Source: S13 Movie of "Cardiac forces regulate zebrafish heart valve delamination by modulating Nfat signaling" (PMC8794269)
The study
The authors image the developing atrioventricular valve (between atrium and ventricle) in living and fixed zebrafish embryos, and test how mechanical forces from heartbeat and blood flow, and genes that respond to them, act on how the valve forms and works.

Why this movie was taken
It is part of a test of valve function in klf2 mutants (klf2a and klf2b both mutated; label klf2-/-), compared with klf2+/+ controls in a separate movie. One live embryo, about 98 hours after fertilization, mounted in agarose. Brightfield, no fluorescent marker; unlabelled red blood cells are followed to read blood movement. Single panel, 20x objective, 500 frames per second (2 ms per frame); printed clock 0 to 348 ms. Scale not stated. By the paper's convention the ventricle is on or toward the left, the atrium on or toward the right. Top right symbol is the authors' flow annotation: 0, no flow; +, atrium to ventricle; -, ventricle to atrium (a key; not every symbol need appear). Whether this embryo's valve is of normal thickness is not stated.

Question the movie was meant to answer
In which direction does blood move between atrium and ventricle over the cardiac cycle in this embryo?

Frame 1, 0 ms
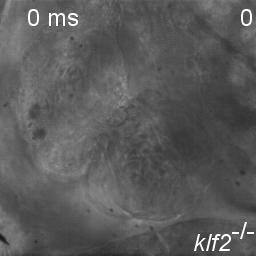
The embryonic heart pumps blood through two chambers in series: the atrium, which collects venous blood, and the ventricle, which ejects it toward the outflow tract. Between them, the narrow atrioventricular canal carries endocardial valve tissue on a myocardial sleeve. Normally the atrium contracts first and pushes blood through the open valve. The ventricle then contracts, and the leaflets meet to block its return. In zebrafish, klf2a and klf2b encode transcription factors that endocardial cells switch on in response to flow, and other work ties them to valve formation. This movie tests whether a valve built without both still keeps blood moving one way, with red blood cells as natural tracers.

Here the atrium holds a store of blood, seen as a mottled mass of red cells reaching up to the canal, and its thin wall bows outward. The ventricle is paler, with few distinct cells in its lumen, so it probably holds less blood, although its thicker trabeculated wall also obscures cells. The authors mark no flow across the canal. Together these suggest a filled atrium shortly before it contracts, but a single frame cannot show the phase or whether the leaflets are sealed. The test is which way the cells cross next, especially during ventricular contraction.

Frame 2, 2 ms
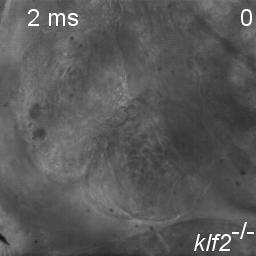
The heart stays in the same state over these 2 ms. The atrium keeps its store of red cells and its bowed wall, the ventricular outline holds, and the authors still mark no flow across the canal. At the mouth of the canal, the texture of tissue and cells shifts slightly, but this is too small and too brief to read as a leaflet moving or as blood crossing.

This stillness is expected, because 2 ms is a tiny part of a heartbeat, which in zebrafish larvae of this age usually lasts a few hundred milliseconds. It does suggest that neither chamber is driving a fast jet at this instant, since that should displace red cells visibly even between neighbouring frames. It says nothing yet about valve competence: with little pressure difference across the canal, blood could stand still whether the leaflets are sealed or open.

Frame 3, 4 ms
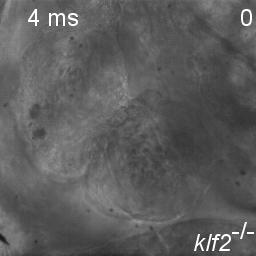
The heart is still between strokes: neither chamber visibly changes size over these 2 ms, and the authors again mark no flow between them. The wall of the ventricle and the bowed wall of the atrium move too little to see, so there is no sign yet that a contraction wave has begun in either muscle layer. Within the atrium, though, the packed red cells do not simply jostle. They creep together, by well under one cell's width, from the far end of the chamber toward the end that meets the canal. This is probably venous blood still topping up a nearly full atrium, since none of it is seen to enter the ventricle.

With 4 ms now free of visible crossing, a fast jet through the valve at this moment looks less likely still. A slow leak could escape notice over so short a time, and the leaflets cannot be resolved well enough to say whether they meet.

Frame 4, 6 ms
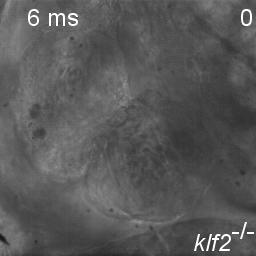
The heart is in slow filling through 6 ms, with no stroke under way and no flow marked across the canal. The free wall and tip of the ventricle look still from frame to frame, but over the whole 6 ms the wall creeps outward very slightly, and the atrial wall facing it spreads a little too. The ventricular muscle is therefore probably relaxing, and it is clearly neither ejecting blood nor filling quickly. The red cells in the atrium keep nearly the same arrangement while drifting slowly toward the canal end, with no fast stream forming at the valve.

Slow widening of both chambers fits the lull before atrial contraction, with both muscle layers probably relaxed and the atrium still receiving venous blood. A small shift of the heart in depth could mimic part of it. The valve has not yet been visibly challenged, so the absence of backflow here does not show that this klf2 mutant's leaflets can seal.

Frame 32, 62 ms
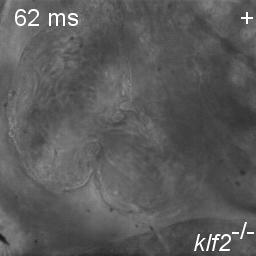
The atrium has emptied much of its blood into the ventricle, so the heart has moved from its pause into ventricular filling within what is probably a single beat. The packed red cells seen in the atrium at 6 ms have thinned to a paler, sparsely textured lumen, and its wall has drawn inward beside the canal. The ventricle has swollen, its outer wall pushed outward and its lumen now filled with darker, streaked blood. The authors mark flow from atrium to ventricle, which these volume changes support.

Atrial muscle shortening probably drives most of this transfer, with the relaxed ventricle yielding, although ventricular recoil could help. This supports the earlier reading of a lull before atrial contraction. Rounded tissue now flanks a passage at the canal, consistent with an open valve, though individual leaflets remain unclear. This klf2 mutant valve therefore lets blood forward; whether it prevents return awaits ventricular contraction.

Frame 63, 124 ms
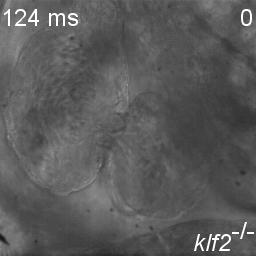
The ventricle has finished filling and the heart has reached the turnaround between forward flow and ventricular ejection, with no blood marked as crossing the canal. The ventricular wall bulges slightly further than at 62 ms, and its red cells, streaked earlier, now show as a packed mottle of separate cells. This mottle was almost at rest until about 118 ms. In the last few milliseconds the cells have turned and begun to move toward the outflow end. Ejection is therefore probably just starting, although the tip has not yet drawn in.

At the canal, the rounded valve tissue that flanked an open passage has shifted toward the atrium and come together into a compact, darker cluster that narrows or fills the gap. Falling forward flow and rising ventricular pressure probably push the leaflets together, helped perhaps by the canal muscle shortening. Apposition is not proof of a seal, because the leaflets' contact surfaces are not resolved.

The atrium is already refilling: it has drawn away from the ventricle below the canal and rounded out above it, and red cells stream through it from its far end toward the canal. That direction fits venous return into a relaxing chamber. The real test of this klf2 mutant valve is only beginning.

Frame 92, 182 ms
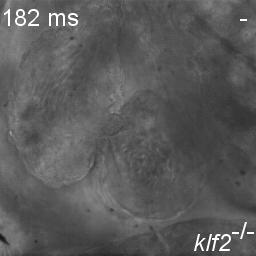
The ventricle is now contracting, and by the authors' mark its valve is not holding all the blood back. Since 124 ms its outer wall has drawn inward along the free side and tip, and its red cells stream as long streaks away from the tip toward the outflow end, so most visible ejection goes the proper way. The authors mark flow from ventricle to atrium throughout this contraction so far, from about 130 ms, which means that part of the stroke leaks backward.

The atrium, meanwhile, has gained a dense patch of distinct red cells just beyond the canal, but these cells did not visibly come through the valve. They moved up from the far end of the atrium toward the canal, opposite to the way a leak would carry them, so the patch is mostly venous filling of a relaxing chamber. No stream of cells from ventricle to atrium can be followed in this focal plane. The leak may be slow, carry mainly plasma, or pass above or below the focus.

The valve tissue remains a compact dark cluster in the canal. If blood is slipping past it, its closure was incomplete or did not withstand ventricular pressure. Whether losing klf2 causes this leak depends on the controls.

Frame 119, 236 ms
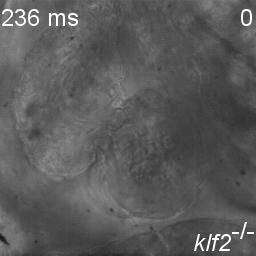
The ventricle is near the end of its contraction, and marked backflow has stopped, with blood at rest across the canal since about 206 ms. Since 182 ms its free wall and tip have drawn further inward, and they are still creeping in. By now they have covered roughly four fifths of the tip's inward travel from its fullest bulge. The long streaks have shortened and lost some alignment, as expected if ejection is slowing.

The atrium is well filled, with packed red cells that now come close to the canal. The compact valve cluster has loosened into a more oblique, drawn-out band, so the leaflets or canal wall have shifted, but whether they meet remains unresolved. When the marked leak ended, the ventricular tip was still drawing in at an undiminished rate and cells were still moving toward the outflow. Late sealing of the leaflets is therefore a good candidate. A smaller pressure difference across the canal, as the ventricle weakened and the atrium filled, could also have stopped it, since no pressure is measured here.

A full atrium, a pale ventricle and no crossing recall the state at 0 ms, so this klf2 mutant heart is probably nearing the end of one beat, with some blood having gone back, by the authors' mark, before the next atrial contraction.

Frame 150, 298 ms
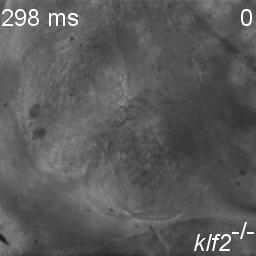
The heart is in the quiet part of its cycle, with a full atrium facing a small ventricle and no blood marked as crossing the canal. After 236 ms the ventricular tip and free wall drew in a little further and were smallest at about 275 to 285 ms. By now they have started to creep outward, so the ventricle has passed from the end of contraction into early relaxation. The atrium has spread slightly toward it below the canal, probably from venous return. Its red cells stay mottled and drift slowly from the far end toward the canal, without forming a fast stream at the valve.

The valve tissue has changed from an oblique band to a rounded, dark-edged lobe at the canal. The leaflet tissue has probably recoiled or been carried by the canal wall, but the view does not show whether it seals. With both chambers probably relaxed, little pressure would drive blood either way, so this pause is not evidence of competence. The whole heart now matches its appearance at 0 ms more closely than at any time since the first stroke, which puts one beat near 300 ms, with atrial contraction expected next.

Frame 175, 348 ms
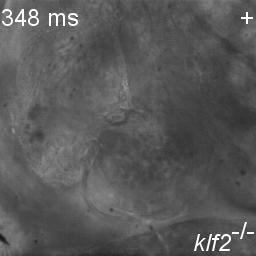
A new forward stroke has begun, with the atrium sending blood into a relaxing ventricle. The ventricle's free wall and tip have kept moving outward since 298 ms. The authors mark flow from atrium to ventricle from 328 ms, and soon afterwards red cells beside the canal speed up into streaks aimed at its mouth. The atrium still holds many cells and has changed shape only modestly, so this is probably early in its emptying. The ventricle was widening well before forward flow was marked, and the atrial wall facing it was still bulging until about 340 ms. Ventricular relaxation may therefore help draw in the first blood. Atrial contraction starting at the far end could also push blood toward the canal and produce that bulge, and it probably drives the fast stream now.

The valve tissue now shows as two lobes, one flattened and sharply edged, with a dark, probably blood-filled passage widening between them, which fits leaflets being pushed apart.

Forward flow returns 306 ms after its first marked onset, which supports a beat of roughly 300 ms. Over the cycle, blood went forward, stopped, was marked as leaking back during ventricular contraction, and stopped again. This klf2 mutant valve therefore opens, but by the authors' mark it does not enforce one-way flow. Attributing the leak to klf2 loss still requires comparison with controls.

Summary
The embryonic heart moves blood by alternating atrial and ventricular contraction, with valve tissue in the canal between them meant to make flow one-way. From 0 to 6 ms no stroke was under way: a full atrium faced a small ventricle that was slowly relaxing. The authors mark forward flow from 22 to 88 ms, and red cells visibly streamed through the canal as the ventricular wall moved out most sharply at about 40–70 ms. By 124 ms the ventricle was full, flow across the canal had stopped, the valve tissue had drawn together, and ventricular blood was just turning toward the outflow. The tip then drew inward from about 135 to 275 ms. Backflow into the atrium is marked from 130 to 204 ms, while red cells in the ventricle streamed toward the outflow and the atrium refilled from its far end. No crossing is marked from 206 to 326 ms. The ventricle was smallest at about 275–285 ms and then began to widen. Forward flow resumed at 328 ms, and at 348 ms the valve lobes stood apart. One beat took about 300 ms, and the valve opened well but, by the authors' marks, leaked on closing.

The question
Blood moves both ways in this klf2 mutant by the authors' marks: from atrium to ventricle for about 68 ms during filling, and from ventricle to atrium for about 76 ms, a quarter of the beat, during ventricular contraction. For the rest no crossing is marked. Forward flow is directly visible as cells streaming through the canal. Backflow is not: during the marked interval the red cells gathering beyond the canal came from the far end of the atrium, so they show venous filling, and no stream of cells from ventricle to atrium can be followed in this plane. The leak therefore rests on the authors' reading and could be slow, mainly plasma or out of focus. The klf2+/+ control movie, with a beat of about 264 ms, is marked forward from 22 to 80 ms and again from 286 ms, and never backward. Its atrium also refills from the far end during ventricular contraction. The pair fits a leak linked to klf2 loss, but one embryo of each kind cannot prove it. In other work only about half of klf2 mutants had clearly impaired valves at 80 hours [PMC6329608], and backflow is normal before valves mature [PMC2773122], so delayed valve formation is one possible explanation. Leak volume is not measured.

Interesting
1. Marked backflow ended at about 206 ms, roughly 70 ms before the ventricular tip was furthest in and while blood was still moving toward the outflow. The leaflets may seal late, or pressures may have come closer as the atrium filled. Confidence is low to moderate, since pressure is not measured and the heart could shift in depth. Fast volumetric imaging of labelled endocardium with red cell tracking would separate these.

2. The ventricle began to widen at about 285 ms, some 40 ms before forward flow was marked, and the atrial wall facing it still bulged when that flow began. Ventricular relaxation may help draw blood in before atrial contraction does most of the work, or a contraction wave starting at the atrial inlet may bulge the canal end first. Confidence is low to moderate. Calcium imaging of both chambers alongside cell tracking would time each contribution.

3. The valve tissue shifted toward the atrium as it closed, between about 80 and 120 ms, and stayed a compact cluster through the marked leak, whereas it formed two separated lobes when open (348 ms). The leaflets may meet without enough contact, or be pushed toward the atrium. Confidence is low in brightfield, and such a shift may also be part of normal closing. Leaflet shape and contact length through the beat could be compared with leak size in mutants and controls.

